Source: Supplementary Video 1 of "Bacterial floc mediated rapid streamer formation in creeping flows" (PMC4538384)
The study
The authors pump a Pseudomonas fluorescens CHA0 culture (wild type, expressing GFP), grown about 48 h so that it contains flocs (bacterial aggregates held in extracellular polymer, EPS) as well as single cells, through a PDMS microchannel with staggered micropillars, and study how the biomass behaves in very slow (creeping) flow.

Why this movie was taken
It follows the device from the initial filling period, when the liquid front is still advancing over the pillars, under a constant rate set by a syringe pump. Only the red channel is shown: 200 nm red fluorescent polystyrene beads mixed into the culture, which embed in the EPS and act as tracers; the GFP of the bacteria is not shown. Pillars are 50 µm in diameter, 75 µm between centres; the channel is 50 µm high. Single panel, no clock; playback is 2x (1 s of video is 2 s of experiment). Scale bar 50 µm. The white ellipse is drawn by the authors to mark a region.

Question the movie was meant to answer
What happens to the bead-labelled biomass among the pillars as liquid enters and flows through, where, and on what timescale?

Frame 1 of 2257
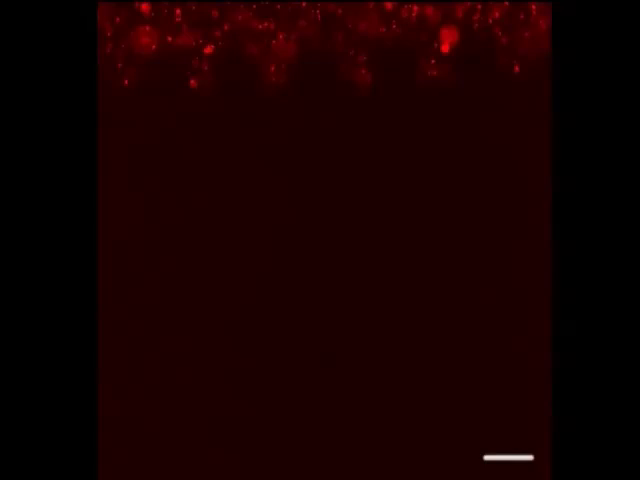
Pseudomonas fluorescens CHA0, grown for about 48 h, enters this pillar array as a mixture of single cells and flocs, which are communities glued together by secreted EPS. In other biofilms this polymer network is viscoelastic: it resists brief loads elastically but creeps and yields under sustained stress, and it sticks to surfaces. The 200 nm beads lodge in the EPS and report where the matrix goes. The bacteria themselves are unseen here, so bead signal alone cannot separate cell-rich flocs from bead clumps. The experiment asks whether flocs pass through the gaps of roughly 25 µm, catch on pillars, or are deformed by slow viscous flow and by the advancing air–liquid interface, whose capillary forces could be much stronger.

At this moment the culture has only begun to fill the array. Bead-bearing material occupies roughly the first 90 µm at the inlet-side edge, and its front extends in tongues about 75 µm apart, matching the pillar spacing, so the liquid is probably advancing between pillars. The compact bright bodies, some near 20 µm across, are probably bead-laden flocs, while the fine points are likely loose beads or small clusters. Downstream, the array carries no bead signal and is presumably still air-filled. No streamers or pillar-bound threads are evident yet.

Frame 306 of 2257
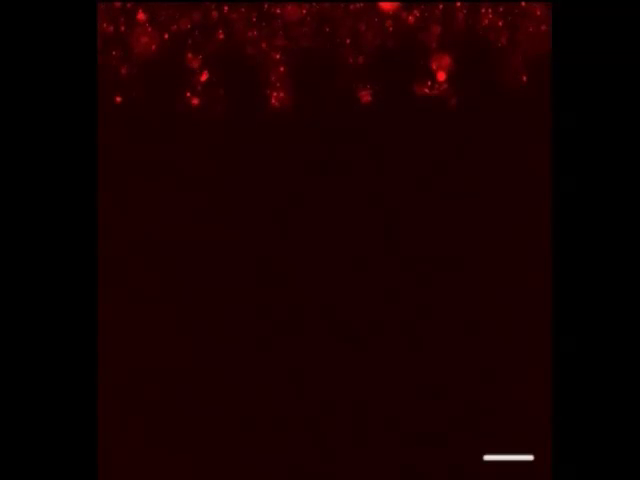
The flocs are riding the creeping liquid as cohesive bodies, and the front still advances slowly between the pillars. A floc and the small bright body attached to it travel about 27 µm downstream together without separating or clearly stretching, consistent with EPS holding them against gentle viscous stress. Much of this movement comes in the last sixth of the interval, when clumps in neighbouring tongues also advance faster. The front therefore probably moves unevenly despite constant pumping, perhaps because the air–liquid interface pins briefly on the pillars and then slips.

The leading clumps advance only about 16 µm, so the floc pair is closing on them, and bead-bearing material ahead of it now forms a sideways band. This suggests biomass is collecting behind the interface, where liquid arriving mid-channel must turn outward. By contrast, a broad floc nearer the inlet barely moves, so it has probably stuck to a pillar or channel surface. No threads connect the flocs yet.

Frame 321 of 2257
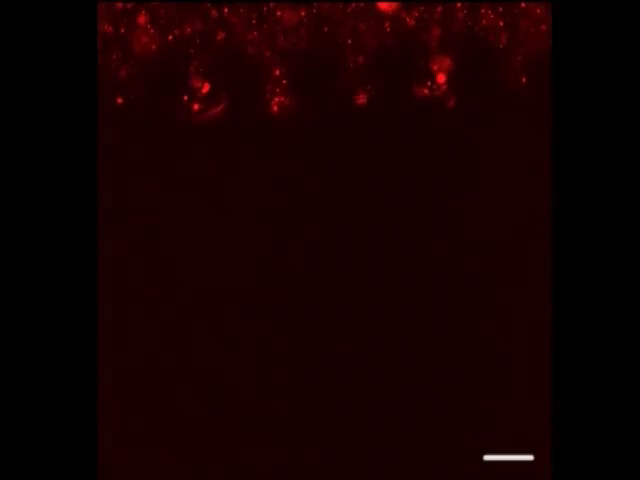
The front is now slipping forward mainly in one gap, which supports the idea that the interface advances tongue by tongue under constant pumping. There, a compact bright body, probably a floc, is carried about 10 µm downstream while the clump ahead moves only about 6 µm, so biomass keeps crowding behind the front. A curved band roughly 30 µm long, absent at the start, brightens steadily ahead of them and bulges downstream. This is the shape expected of an advancing meniscus on hydrophobic PDMS, so beads and perhaps EPS are probably collecting at the air–liquid interface, where capillarity can hold them. Light bent by the curved interface could also contribute.

In the next gap, beads catch up with their leading clump by several micrometres. The floc pair followed earlier shifts only about 2 µm; its tongue may be temporarily pinned, or the floc may be catching on a surface. The flocs remain cohesive. The new arc lies along the front rather than connecting pillars, so it is not yet evidence of a streamer.

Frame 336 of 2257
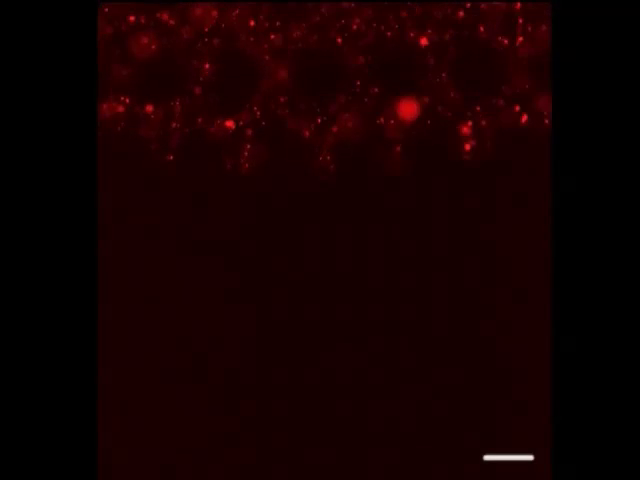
The liquid front has jumped past a whole row of pillars, advancing roughly 55–60 µm, which strengthens the pin-and-slip picture. Several neighbouring gaps release early; the gap holding the floc pair follows, and the outer gap lags until near the end, with a near-standstill between bursts. The culture now surrounds round bead-free pillars, and new tongues enter the gaps of the next staggered row, directly downstream of them.

A floc about 24 µm across rides the burst through a gap of similar width, then swerves about 35 µm sideways behind a pillar when the next gap opens. It stays round, so its EPS held it together without visible lasting deformation. The floc pair appears to have rearranged, though its parts cannot be traced confidently. By contrast, the broad floc near the inlet shifts only a few micrometres, supporting attachment.

The curved band has vanished, so it was probably a transient feature of the meniscus, not durable EPS. No streamers have formed.

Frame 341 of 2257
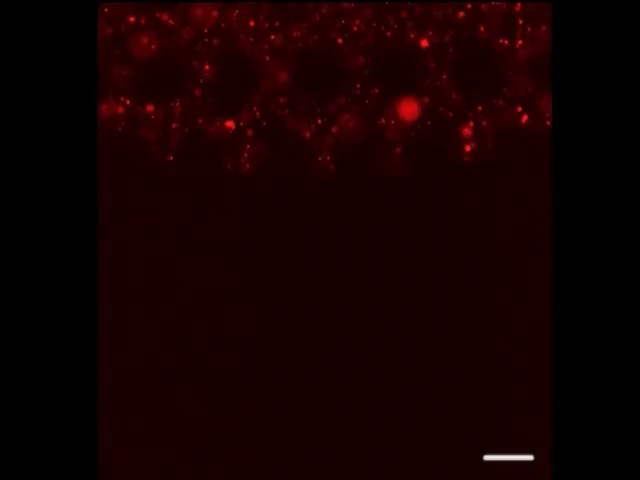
The liquid front has come almost to rest after its jump past the pillar row, which fits the pinned phase of the pin-and-slip cycle. Beads at the tips of most tongues move by less than about 1 µm, while biomass in the outer gap, the last to release, still creeps 1–2 µm downstream. Its two neighbouring clumps shift together with no clear change in spacing. The menisci are probably caught on the next staggered pillars. With the syringe still pumping, the incoming liquid may be advancing outside this view, or slightly expanding the flexible PDMS and tubing as pressure builds for the next release.

The large floc sits almost still behind its pillar and remains round, with no visible recoil after the burst. That agrees with little lasting deformation, but its stillness does not show attachment, because the surrounding beads have slowed too. No EPS threads link pillars or flocs.

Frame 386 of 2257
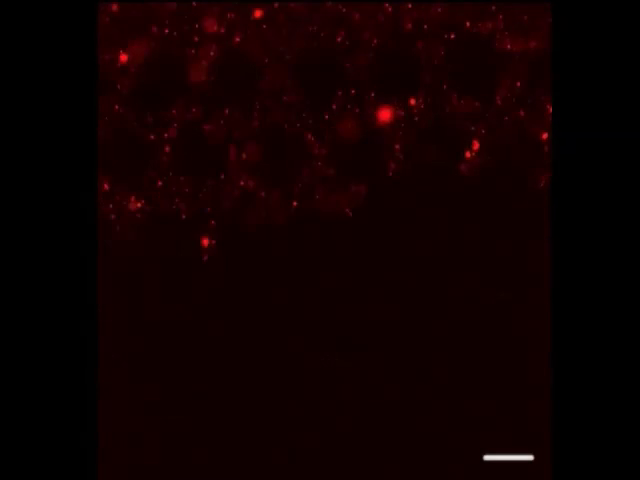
The liquid front creeps, then releases abruptly across about half of its width, so pinning now differs between groups of gaps. For most of the interval, tongue tips barely move. Then, in the last sixth, one side clears another pillar row, advancing about 45 µm generally and nearly 90 µm in one clump-bearing tongue, while the other side stays pinned. Liquid is probably shared sideways when one meniscus gives way, as in jumps known from other porous media.

The large floc fits this: it drifts about 10 µm away from the released side, then is swept back some 34 µm toward it, still round. It is therefore mobile, not attached. By contrast, a dim, diffuse floc nearby shifts only about 5 µm through the burst, so it may be stuck to a surface.

In a pinned tongue, two clumps pivot and close from about 17 to 12 µm, suggesting crowding behind the meniscus. No EPS threads are visible.

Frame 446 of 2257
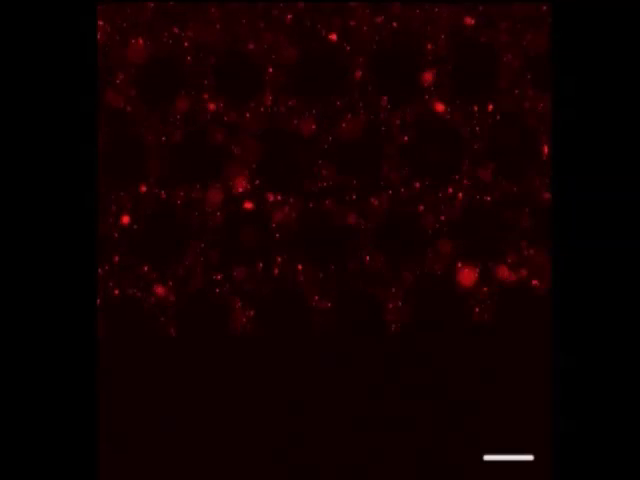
The liquid front keeps advancing in pin-and-slip steps. The side that was pinned releases first, sweeping the large floc about 110 µm diagonally downstream. A long near-standstill follows, in which one leading clump creeps only about 17 µm. Then the side that led before slips again, advancing about 70 µm, before the lagging side follows and the tongues line up at a new pillar row. During that offset, the large floc is drawn about 25 µm sideways and a smaller clump closes on it, supporting liquid sharing between gaps.

The large floc remains compact, so its EPS withstands these bursts. In contrast, the dim, diffuse floc upstream stays within a few micrometres, which strengthens the case that it is attached. A bright body at the lateral edge shifts only about 15 µm and becomes elongated along the flow, probably because it is anchored and its EPS is yielding to shear, though rotation could look similar. No threads span the pillars yet.

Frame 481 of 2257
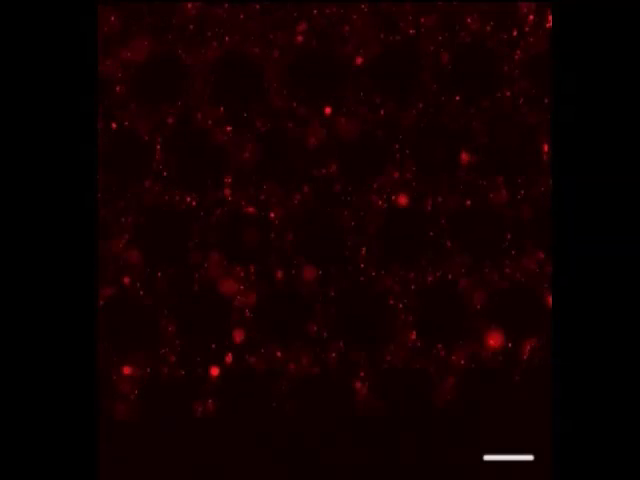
The liquid front clears another row as a release that spreads sideways. After staying pinned for about half the interval, the front gives way at one lateral edge, then across more than half the width, while the opposite side holds until the end. The tongues finish about 80 µm farther on. This is probably cooperative filling, with each released meniscus helping its neighbour let go. The large floc fits this: it drifts about 20 µm, stalls, then moves about 55 µm in the last sixth, still round.

Flocs that meet do not necessarily join. Two dim flocs come within about 16 µm, then travel separately, and two bright clumps part around a pillar, their spacing growing from about 30 to 75 µm. Any EPS contact was too weak to hold them. One of the two clumps then stops on that pillar's flank and shifts only a few micrometres in the final frames, while its former neighbour is carried on by the burst. It was probably caught there, although the hold is still brief. A bright clump stays within about 5 µm on another pillar's upstream face, where flow stagnates, and becomes flatter and dimmer. It probably stuck there and is shedding beads or deforming, though a focus change could contribute. The edge body also stays put, supporting anchorage. No threads bridge pillars.

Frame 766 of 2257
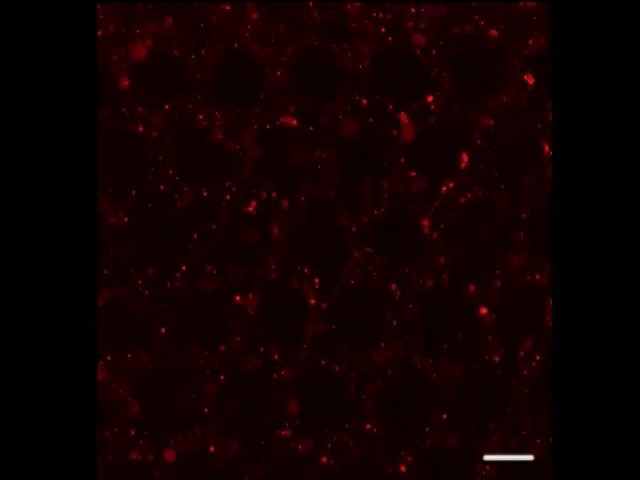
The liquid front has left the view within the first third of the interval, carrying the large floc out still round, so this part of the array is fully wetted. The flow nevertheless stays stop-and-go: beads almost freeze for long stretches, then bursts replace the free material across the field. Menisci farther downstream may still be pinning and slipping, and syringe pumps driven by stepper motors can also deliver unsteady flow at low rates (PMC7231304).

Flocs are being captured and kept through these bursts. The clump that stopped on a pillar flank as the front passed has not moved since. Another lodges in a mid-array gap early on and stays to the end. A clump near the lateral edge first travels about 60 µm, then holds its place while free beads and other flocs change around it. Small bodies also settle on pillars farther downstream and persist. The edge body and two dim flocs upstream have not moved, supporting firm EPS attachment.

The flank clump brightens late in the interval and reaches nearly 20 µm along the flow, probably mainly by gathering beads, though EPS creep could add to this. In the final frame, beads line up between it and the mid-array clump, about 75 µm away, as a possible first thread. A chance alignment along a streamline remains possible, so the thread must persist to count.

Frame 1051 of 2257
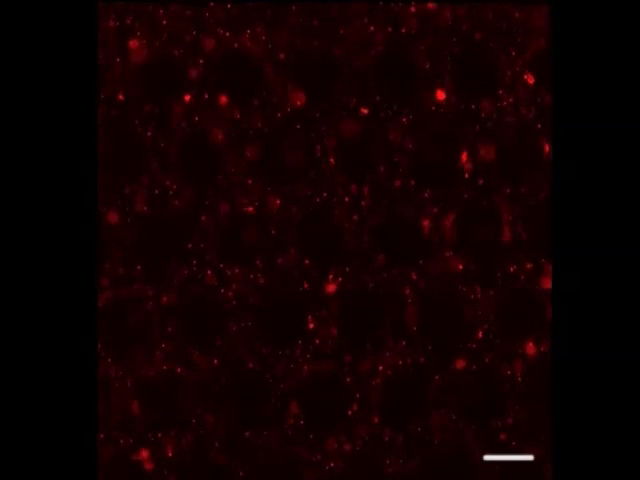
Flocs are now being caught on pillar walls, and the flow appears to be drawing some of them out. By mid-interval, two new bodies flank one mid-array pillar, and both persist to the end while free beads and other flocs stream past. One faces the clump already lodged across the gap, so biomass now narrows that passage from both walls. The other is a streak some 45–60 µm long, aligned with the flow. It probably began as a floc that stuck by its EPS while shear in the narrow gap pulled the rest downstream; stacked small flocs remain possible. A rounder, dim floc also settles beside the next pillar upstream and stays.

Capture is selective: bright bodies touch the lodged clump and the new deposit, then leave. The edge clumps and a dim upstream floc hold, supporting firm attachment.

The earlier bead alignment did not persist, so it was a passing streamline, not a thread. The upstream anchored clump ends with a short trailing tail, too new to call a streamer.

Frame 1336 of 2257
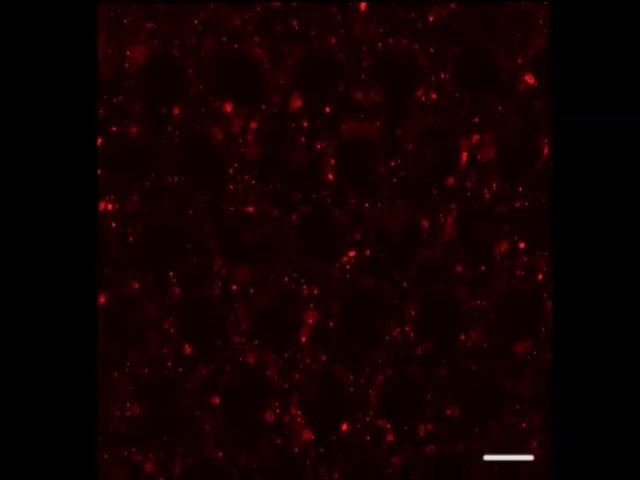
Captured biomass now grows by flocs joining it, rather than by being spun into threads. The dim, round floc on one pillar's upstream face, about 20 µm across, keeps its place and size until a second floc appears abruptly against its side partway through. The two lobes then stay together as a band roughly 40 µm wide. Slow flow splits around that stagnation region, so arriving flocs probably linger there long enough for EPS to stick.

The flow-aligned streak soon gives way to a compact body some 20 µm farther along the same pillar wall, which then holds its place. Attachment there was probably partial: the EPS slid, rolled or tore before catching again. This weakens the earlier idea of a floc being steadily drawn out. Its partner across the pillar and the clump lodged opposite stay put, so that gap remains narrowed, while large bright flocs still pass through the array uncaptured.

The anchored clump's short tail did not last, but material has built up on its upstream side. Farther downstream, one clump on a pillar flank enlarges and another lodges about 110 µm beyond it on the same flow path. Bead strings now line two other pillar walls, but they do not bridge pillars and are not yet streamers.

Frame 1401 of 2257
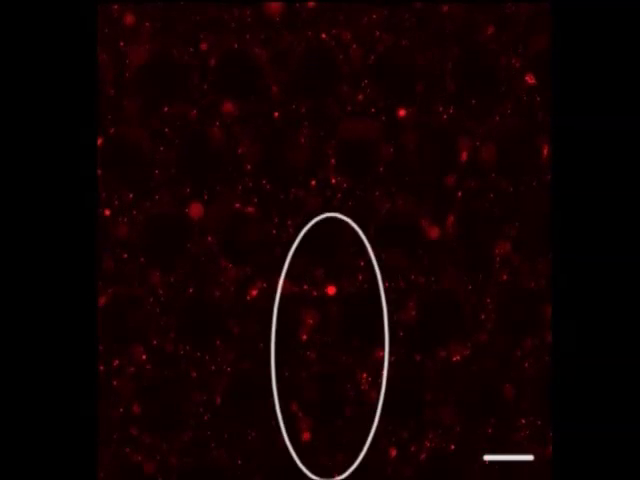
Attached biomass is holding its place while mobile flocs mostly brush past it, so the array keeps a few EPS footholds rather than filling evenly. Inside the authors' ellipse, an elongated clump about 20–25 µm long stays in its gap, and another roughly 110 µm downstream also stays within a few micrometres. A small bead cluster touches the upper clump and a diffuse floc drifts just downstream of it, but neither is kept. Contact alone is therefore not enough; capture probably needs a longer stay or stickier EPS.

The clumps line up with the flow, so they could be the ends of a future streamer, but only scattered beads lie between them. A compact round body about 10 µm across now approaches from upstream, drifting some 7 µm.

The two-lobed band and the deposits flanking the mid-array pillar also persist. Free material still alternates between slow drift and bursts that replace it completely. The longest burst lasts several frames and beads keep moving between bursts, so this is more likely pulsed flow than gaps in the recording. Attachment through the bursts is therefore the more reliable signal.

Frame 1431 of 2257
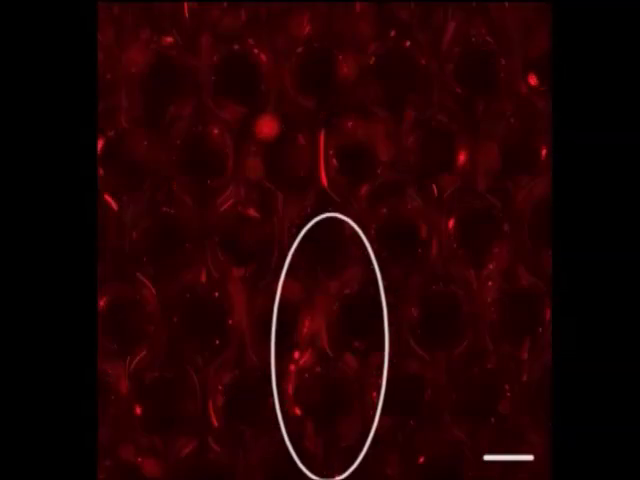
The flow changes character, and moving biomass can now be told from captured biomass. Flocs and beads barely drift at first, are abruptly replaced, pause again, and end as streaks up to about 55 µm long that bend round the pillars. These streaks are the paths of mobile material within one exposure, not EPS threads. Attached bodies and background brighten together by roughly 1.7-fold, so exposure or gain has also risen, but that alone is too little to turn points into such long streaks. The liquid has therefore probably sped up sharply.

The bodies that stay compact are held against that flow, including the lateral edge clumps and the deposit on the near flank of the mid-array pillar. A round floc about 25 µm across arrives mid-interval and stays within some 6 µm near a pillar's upstream face, probably caught near stagnation.

Inside the ellipse, an unblurred string of bead-laden bodies about 55 µm long now hugs a pillar's flank, just downstream of the upper clump. Its lower end is a small body that has held this spot since about frame 690; the rest appears with the streaks, as redistributed or newly snagged biomass, and is a candidate streamer root. The lower clump was clear until just before the streaks and is now gone, so the faster flow probably tore it away.

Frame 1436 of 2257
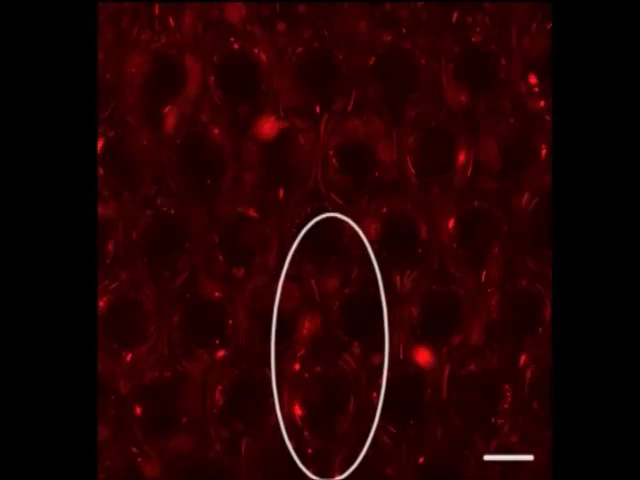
The string along the pillar flank inside the ellipse now looks like anchored biomass mixed with mobile pieces, not one continuous EPS thread. Its lower body stays in place, brightens and broadens, and the clump upstream also holds. Between them, the middle of the string thins and its upper bright bead cluster is gone, or has slid about 12 µm downstream. Material is probably moving along the wall and partly being caught at the lower foothold. A few points trail downstream, but no connected streamer has formed. Calling the whole string a candidate root was therefore too generous.

The long streak in the upstream gap has vanished, confirming that it was passing material. The floc near the pillar's upstream face stays within a few micrometres but gains a sideways extension, perhaps from EPS spreading in the dividing flow or from another floc touching it. A compact floc about 20 µm across appears between pillars beside the ellipse, too newly arrived to call attached.

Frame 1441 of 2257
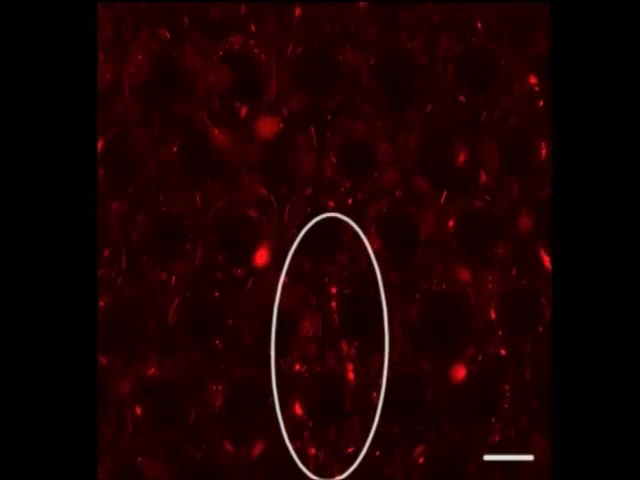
Bead-laden biomass has appeared in a new flow-aligned line inside the ellipse, the best streamer candidate so far. The line runs for roughly 90 µm, from one pillar's flank into the gap leading to the opposite flank of the next pillar downstream. Its points and lumps could be clumps on a stretched EPS thread, but they are interrupted. They appear abruptly and have been in view only briefly, so flocs queued on a streamline would look the same. A second broken line has formed near the lateral edge.

The established footholds pass another test. The lower body and the small cluster above it hold, as does the deposit on the near flank of the mid-array pillar, while free material is replaced. The upper clump has lost its bright core and spread, perhaps losing beads or shifting out of focus; part of its fading is a dimming of the whole field. The floc by the upstream pillar stays but has lost its sideways extension, so that was probably passing material, not spreading EPS. The compact floc beside the ellipse has left its position, so it was not attached. On the other side of the ellipse, a bright floc about 20 µm across has arrived at a pillar's downstream flank.

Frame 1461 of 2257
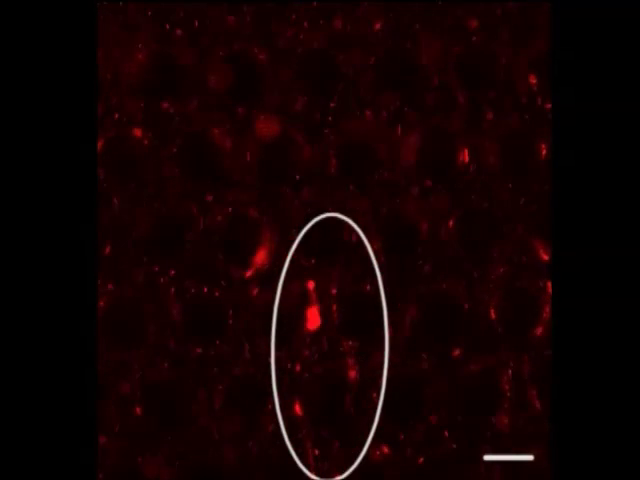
Captured flocs are now visibly drawn out, and EPS stretching explains this better than at any earlier moment. Beside the ellipse, a bright floc stays on a pillar's downstream flank. It gains an upstream tail early, then by the end extends both ways along the wall, reaching about 50 µm. It is probably stuck at one or more points while viscous drag pulls out the rest. The earlier stop-and-go has given way to flow without visible pauses, so this drag is now sustained.

Inside the ellipse, a brighter body appears abruptly at the very end where the upper clump had faded. Its heavy downstream head joins a small upstream knob through a thin neck, about 50 µm overall. This fits a floc snagged on old biomass and stretched by flow, but an already stretched floc passing by would look the same until it persists.

Both parts of the earlier line hold while free material is replaced, so they are probably anchored, not queued on a streamline. The space between them remains discontinuous. Bead lines also persist near the lateral edge, and a faint trail follows the lower clump's foothold downstream. Several older deposits fare worse: the clump lodged across the mid-array gap and the body on that pillar's far flank are reduced to faint traces, probably eroded or detached, though a focus shift could contribute.

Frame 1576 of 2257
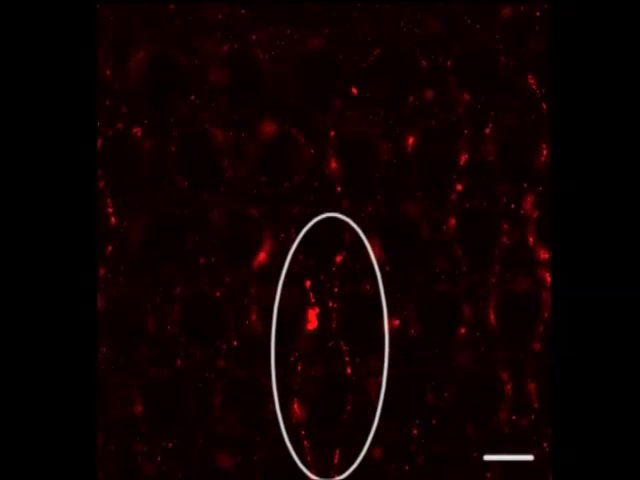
Bead-laden biomass is now persisting as slender, flow-aligned filaments, the strongest evidence yet for streamers. Inside the ellipse, the head-and-knob floc stays put, so it was caught rather than passing. Its neck narrows to a thin beaded strand while head and knob remain about 35 µm apart, suggesting that EPS drains, thins or sheds material under shear without breaking.

Beside it, a new foothold appears early on a pillar flank with a bead string trailing roughly 65 µm downstream. Both persist while free flocs are replaced. Farther down, the thicker deposit on this path resolves into a fine curved string, and broken lines now follow both sides of the next pillar. Together they trace over 200 µm; unlabelled EPS may join the beads, but continuity is unproven.

Similar strings build later near both lateral edges and in upstream gaps, probably as footholds snag arriving material. The floc beside the ellipse holds but soon loses its downstream extension, so I overstated its two-way stretching; that part was probably passing or weakly attached.

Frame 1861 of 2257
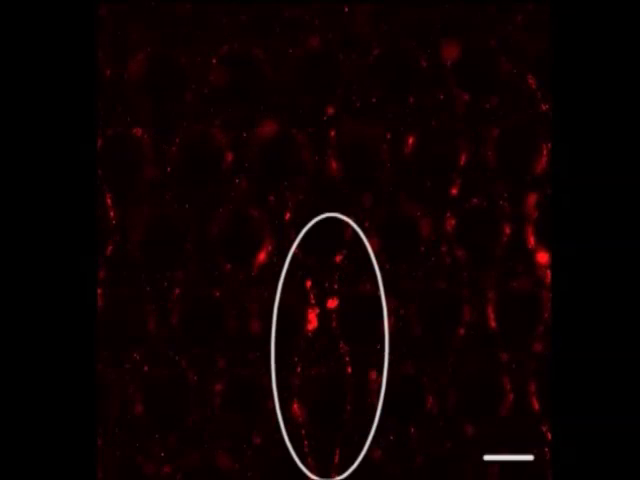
The bead-laden filaments are now acting as traps, so the biomass probably grows mainly by catching flocs rather than by stretching further. Inside the ellipse, a compact floc about 12 µm across lands early on the beaded string across the passage from the head-and-knob floc. It then stays within a few micrometres while free beads and flocs are replaced. EPS on the string probably holds it, though the floc could have stuck directly to the wall. It sits about 25 µm from the bright head, so the passage narrows without being bridged.

Meanwhile, knob and head remain about 35 µm apart and the downstream strings keep their curves, suggesting that EPS tension or wall attachment balances the drag. Because these strings closely follow pillar flanks, some may be wall-bound rather than freely suspended streamers.

At one lateral edge, a round body about 15 µm across joins an existing deposit late and persists, while the band just upstream looks fuller. A small foothold also lasts beside a pillar upstream of the ellipse.

